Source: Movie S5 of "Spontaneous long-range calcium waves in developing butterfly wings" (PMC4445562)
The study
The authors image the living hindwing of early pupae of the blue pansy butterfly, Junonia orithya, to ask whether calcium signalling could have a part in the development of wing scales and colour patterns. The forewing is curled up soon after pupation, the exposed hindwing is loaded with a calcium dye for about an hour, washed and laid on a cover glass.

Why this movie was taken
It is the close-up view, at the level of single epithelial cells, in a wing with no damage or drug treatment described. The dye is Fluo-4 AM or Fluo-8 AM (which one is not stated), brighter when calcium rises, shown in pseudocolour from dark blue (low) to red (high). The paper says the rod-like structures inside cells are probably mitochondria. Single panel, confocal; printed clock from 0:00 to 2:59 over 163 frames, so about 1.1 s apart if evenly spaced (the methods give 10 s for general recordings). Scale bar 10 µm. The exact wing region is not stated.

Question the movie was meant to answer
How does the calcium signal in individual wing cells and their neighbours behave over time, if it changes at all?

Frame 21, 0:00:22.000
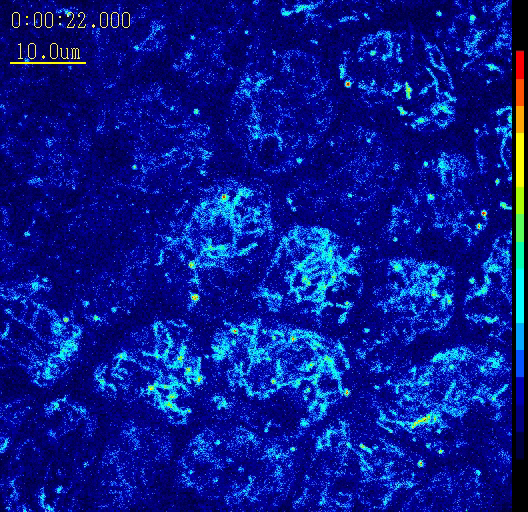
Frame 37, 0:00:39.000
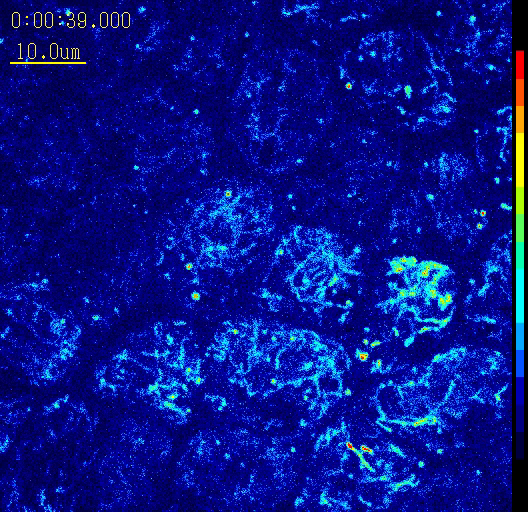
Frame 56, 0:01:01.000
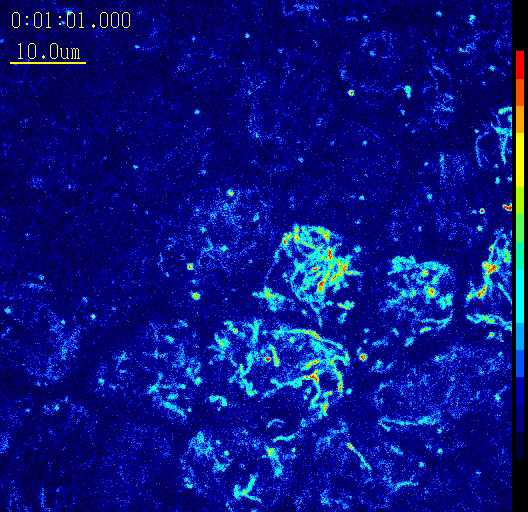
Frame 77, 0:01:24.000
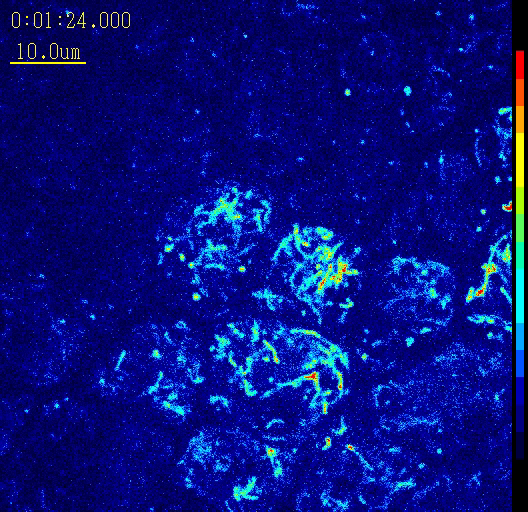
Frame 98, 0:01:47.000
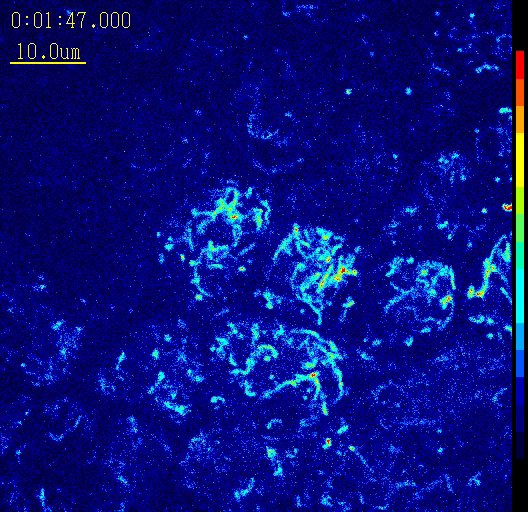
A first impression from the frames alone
Unstimulated wing cells rise one after another, roughly in order of distance from one early cell, as a very slow irregular wave. Seen: onsets at about 15, 23, 30, 51-53, 70 and 88-91 s, broadly outward from the first responder, at about 0.7 µm/s by the notes. Established: this is near the 0.8 µm/s reported for slow fly wing disc waves (PMC4980486). Inference: a regenerative relay with a delay in each cell. It stands out because it occurs with no described damage or drug, and some cells skip or lag, which simple diffusion does not predict.

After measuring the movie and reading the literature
Slow calcium wave crossing butterfly wing cells
In one uninjured butterfly pupal wing, 17 of 23 measured cells switched on calcium one or a few at a time, roughly in order across the field, as the authors themselves reported and plotted.

Two tests the relay claim needs cannot be run here: a blocker of cell-to-cell signalling, and a second wing at single-cell scale. One test partly failed: the order of onsets is clear when 12 to 20 cells are scored (rho 0.69-0.81) but not at the three strictest settings, which keep 8 to 10 cells (rho 0.12, 0.60, 0.60). Few cells remain there, so this weakens the order without removing it.

What is seen: 17 of 23 measured cells show their own upturn from a falling calcium signal, and six do not. A lower-right cell starts at 15.5 s, neighbours follow at 23 and 31 s, five cells at 51-53 s, two at 70 s, and most far cells at 85-98 s. Onset follows distance from the first cell (Spearman 0.79, shuffle p=0.0008) at about 0.6 um/s. A blind grid of tiles gives a similar order (rho 0.59), and 15 of 16 later cells have an earlier neighbour within 20 um, against 12.6 by chance. The picture does not drift and is barely saturated. The field-wide fall and later rise cannot make single cells step up in turn. Neighbouring cells are not independent, so all p values are optimistic.

What is not shown: an origin in "one early cell". A plane fits nearly as well as a ring, and the best source lies nearer the bottom-right corner, so a wave entering from outside is simpler. A regenerative relay is untested. The authors say the mechanism is unknown, saw no effect of a gap-junction blocker, and suggest an extracellular messenger.

I also tried the idea that cells fire in volleys: 5 of 17 within 2.2 s. It stands at one window width only (p=0.009) and disappears without the two edge cells (p=0.38), so I do not keep it.

In other movies, S4 shows one planar front at 1.6 um/s (R2 0.95). S2 gives weak support; S8 is not a clean negative control.

The source paper reports all of this. It describes the same movie as a wave from lower right to upper left lighting a few cells at a time, with uneven intensity, and Figure 2c-e plots six cell regions with onset arrows, five of which match cells measured here. Fly wing discs have slow waves at 0.76 um/s, under mechanical stress. The observation is sound, and it is the published result; only the numerical check is added.

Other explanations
1. A radial wave born in cell A. For: R2 0.73. Against: a plane gives 0.69, and the best free source is at the bottom-right, R2 0.77. About 15%; the field cannot separate them.
2. Independent flashes in chance order. For: strict detector settings give p 0.08-0.39 with 8-10 cells. Against: shuffle p 0.002 or less at four settings, blind tiles, Fig 2e. About 4%.
3. Focus, drift or bleaching. For: slow field-wide fall and later rise. Against: no drift, single-cell steps. Under 3% for the order.
4. Light- or handling-evoked trigger. For: 488 nm laser, displaced forewing, cover glass. Against: the paper says wings floating off glass also show waves, data not shown. About 20% as a contribution; untestable here.
5. More than one front, or volleys. For: 5 of 17 cells in 2.2 s; second rises. Against: p=0.009 only for a 2.5 s window; 0.30 at 1.5 s, 0.05 at 4 s, 0.16 at 6 s; 0.38 at 2.5 s without the two edge cells. About 15%.
Rivals 4 and 5 can hold together with the best explanation.

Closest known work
Nearest: PMC4445562 (opened), the same movie, cells, direction and reading. Left as new: only a numerical check (shuffle, distance fit) and a speed of 0.5-0.6 um/s, slightly below its stated 1-10 um/s.
PMC4980486 (passages opened): fly wing disc slow waves, 0.76 um/s in vivo; bursts of one to two cell diameters at 0.51 um/s in the InsP3R knock-down section; linked to mechanical stress, not spontaneous.
PMC5317010 (passages opened): fly disc waves at 15-36 um/s needing gap junctions; faster.
PMC11856899 (passages opened): same butterfly, oscillations at and near damage.
PMC4481267 (passages opened): same wing; suggests waves travel by cell connections, including epidermal feet; no test of it in the passages read.

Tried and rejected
A plain step detector missed sloping onsets, so I used each cell's own extrapolated trend. Dropping late cells N, S, W and L raises fits to 0.75 (plane) and 0.86 (ring), but is selective and not used. The volley idea failed its window and edge-cell checks. Stricter detection weakened the order and is reported as evidence against. Drift, saturation and repeated frames were rejected as causes. Gap-junction or purinergic blockers and a genetic sensor cannot be run here.

